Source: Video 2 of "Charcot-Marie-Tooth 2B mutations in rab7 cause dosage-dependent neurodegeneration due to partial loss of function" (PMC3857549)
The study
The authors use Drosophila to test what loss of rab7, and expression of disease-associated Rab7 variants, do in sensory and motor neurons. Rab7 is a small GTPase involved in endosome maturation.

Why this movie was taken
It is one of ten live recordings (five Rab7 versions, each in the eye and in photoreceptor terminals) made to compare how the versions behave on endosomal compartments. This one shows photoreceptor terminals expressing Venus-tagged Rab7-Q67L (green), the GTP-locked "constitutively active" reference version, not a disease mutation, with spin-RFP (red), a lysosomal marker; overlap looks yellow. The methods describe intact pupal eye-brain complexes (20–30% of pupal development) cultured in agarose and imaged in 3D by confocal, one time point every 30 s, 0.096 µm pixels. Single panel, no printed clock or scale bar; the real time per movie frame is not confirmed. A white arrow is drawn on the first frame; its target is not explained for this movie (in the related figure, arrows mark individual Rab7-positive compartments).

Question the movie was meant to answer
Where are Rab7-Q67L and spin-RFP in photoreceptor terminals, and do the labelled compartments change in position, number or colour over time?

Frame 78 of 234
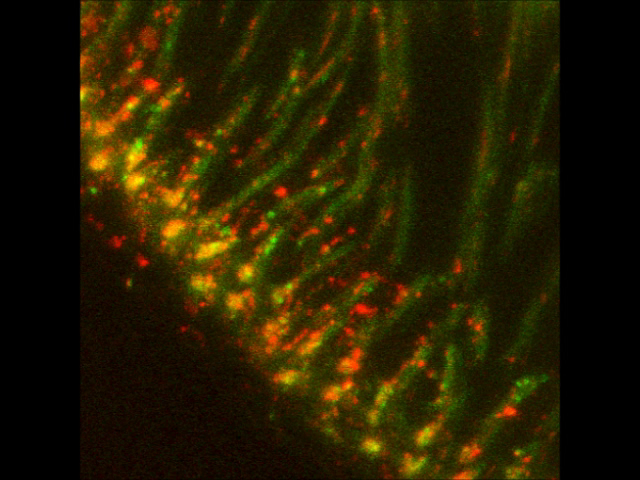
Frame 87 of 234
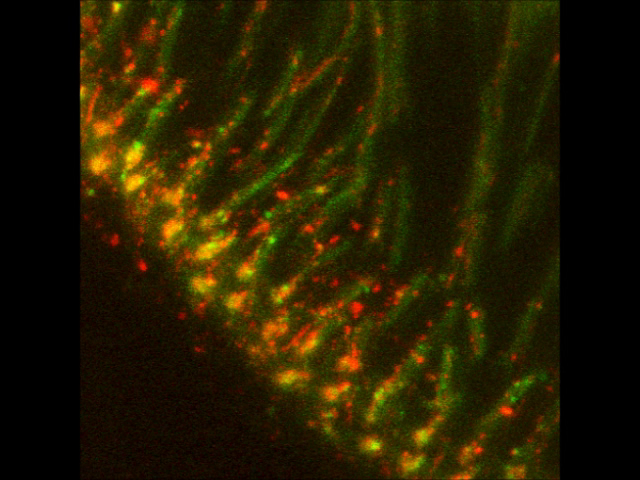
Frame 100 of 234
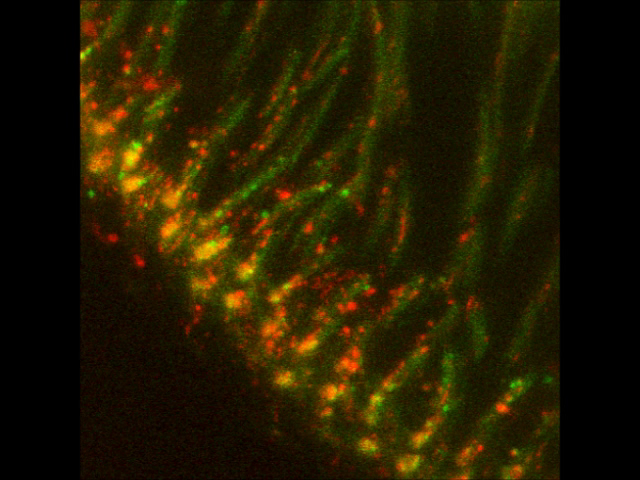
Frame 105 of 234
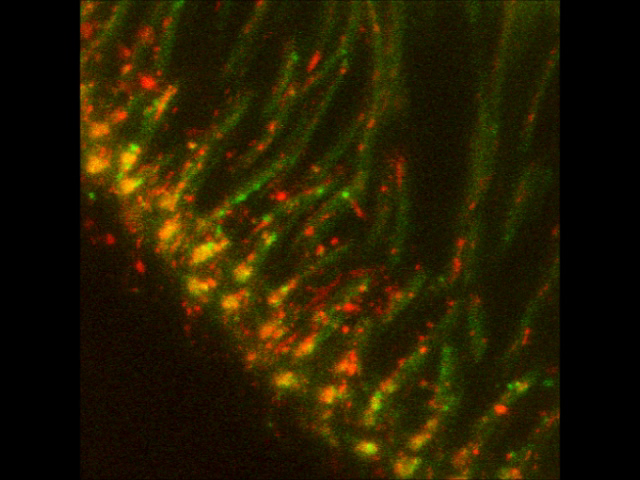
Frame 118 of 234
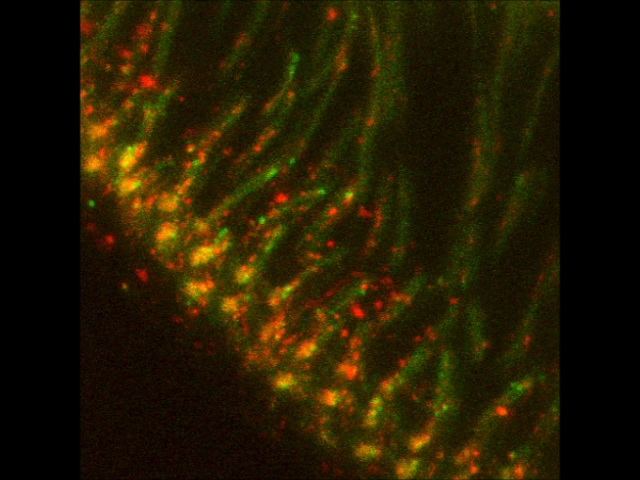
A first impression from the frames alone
A compact Spin-RFP body appears to break up and be replaced by a branched, Rab7-poor Spin-RFP network. Seen: a large bright Spin-RFP body sits here from about frame 78 to 154. It looks split into several spots by about 159-190. Irregular, branched-looking Spin-RFP signal with almost no Rab7-Q67L fills the same neighbourhood at about 200-234. Fainter thin Spin-RFP lines were already there around 94-120. Known: Spinster is needed for autophagic lysosome reformation, in which tubules bud from old lysosomes. In mammalian cells Rab7 has to come off for this, and locked Rab7 hinders it. Inference: Rab7-poor Spin-RFP tubules in a Q67L background could mean that some lysosomes escape the block, or that they belong to a cell with little Rab7-Q67L. A cluster of small lysosomes dispersing would look similar. The notes describe the streaks but not this sequence at one site.

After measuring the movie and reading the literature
Lysosome clump regroups between fibres; recycling unproven
In one spot of one movie, a bright, Rab7-poor lysosome clump between two photoreceptor fibres loosens, regroups and ends as an irregular chain, which looks more like ordinary lysosome rearrangement than recycling that escapes locked Rab7, though the cell and the mechanism are untested.

Lysosomes gather, separate and sometimes form tubules. The first reader saw a Spin-RFP body become a Rab7-poor network and wondered whether lysosomes were escaping a block by locked Rab7. First, what is missing: no z-stack, no marker of cell type or autophagy, no event rate. Cause and cell are untested, and this is one site in one movie.

The body is real: it appears at frame 81 and stays until 162 beside a shaft tip. The late irregular chain is real too. Compactness falls from 0.28 to 0.20, a fall matched by 1 of 82 other boxes, at a site picked by eye. The file has only 40 distinct images, so this is coarse sampling of roughly 17 minutes.

"Breaks up and is replaced" is too strong. The same place was dispersed or branched before the body formed (frame 77). Afterwards the signal splits, regroups at 176-185, splits, regroups at 198 and splits again. Part of the later network was always there. Local red is not lost and sharpness is stable, so redistribution of several bodies is simplest; exchange between planes may add to it.

The reformation idea lacks its key event. Rab7 would have to leave, but Venus relative to red is about 0.14, 0.12 and 0.13 throughout, among the lowest of all large red components (3 of 538, 1 of 361, 5 of 406 at or below). The source's own Figure 8B draws converted Q67L bodies with little Rab7, so a Rab7-poor lysosome is expected and is no sign of escape.

Which cell? The gap position suggests a neighbour such as glia, about even odds. I had read a dark oval ringed by red as a nucleus, but 410 of 1897 other positions show as much ring contrast, and the ring is open late. I no longer rely on it.

In other versions, red-dominant groups that change grouping appear in 2 of 4 terminal movies, one each: K157N rises and falls in compactness (0.22, 0.34, 0.22), while the wild-type cluster mainly becomes more compact. So changing groups are not confined to Q67L, but the exact sequence was found in 0 of 4, and the other two were only sampled.

The nearest known result is the dynamic Spin-RFP network of fly muscle (PMC4574298). What is left as new is a single unproven example near photoreceptor axons. Conclusion: appearance partly confirmed; lysosome-reformation reading not supported; low interest.

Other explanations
Probabilities overlap where marked.
(1) Tubule-based lysosome reformation escaping locked Rab7, about 5%. For: late Y and chain shapes. Against: no Rab7 release (0.14, 0.12, 0.13); re-compaction at 176-185 and 198; already branched at 77; no autophagy marker.
(2) Genuine tubular lysosomes with ongoing fusion and fission, about 15%. For: Spin-RFP marks such networks in live fly muscle (PMC4574298). Against: chain resolves into spots at 203-216; 30 s steps and lossy video cannot show continuity.
(3) Bodies leaving or entering the plane, or projected from different depths, about 30% as a contributor (overlaps). For: 3D tissue, 0.5 um z-steps, projection unknown. Against: local red not lost, red sharpness stable, but neither excludes exchange.
(4) Rab7-poor lysosomes of a photoreceptor, about 35% for location (overlaps). For: the source's Figure 8B draws converted Q67L bodies as red with little green, so Rab7-poor lysosomes are expected there; body lies beside a shaft. Against: only 9 of 1305 other large red component readings are as green-poor, though repeated images of the same bodies are not independent.
(5) Drift, bleaching, saturation, encoding as main cause: rejected. Drift corrected; about 25% bleaching corrected; red reaches 255 in only a few images. Compression may exaggerate connections.

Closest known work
PMC4574298 (opened by passage), nearest: Spin-RFP labels tubular lysosomes in live Drosophila larval muscle, with extension, retraction, fusion and fission; tubules collapse to round bodies on fixation. Same: marker, live fly, chain or branched shapes. Differs: muscle, clear continuous tubules, no Rab7 variants. Left as new: only one example of regrouping near photoreceptor axons with Q67L, without proven tubules.
PMC3857549 (source, opened): conversion to Rab7-poor Spin-RFP bodies, not regrouping.
PMC6697732, PMC4585463 (abstracts only): autolysosome tubulation in lysosome reformation.
PMC4072523 (abstract only): Spin/Spns1 loss, aberrant autolysosomes.
PMC4409299 (abstract only): several glial types surround photoreceptor axons in the adult optic lamina.
PMC6176412 (searched for reformation and Q67L, no match). That Rab7 must leave for reformation is background knowledge, not verified here.

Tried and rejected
First gallery box was misplaced, redone at the true site. Component counts and branch points were too noisy to separate stages. A ring of red around a nucleus-like void looked convincing in averages but failed as a distinctive feature and is no longer used as evidence of a nucleus. By eye the WT cluster loosened and re-compacted; measurement showed mainly compaction with dips, so that claim is withdrawn. Eye movies (1, 3, 5, 7, 9) not opened: wrong tissue. No genotype rate computed.

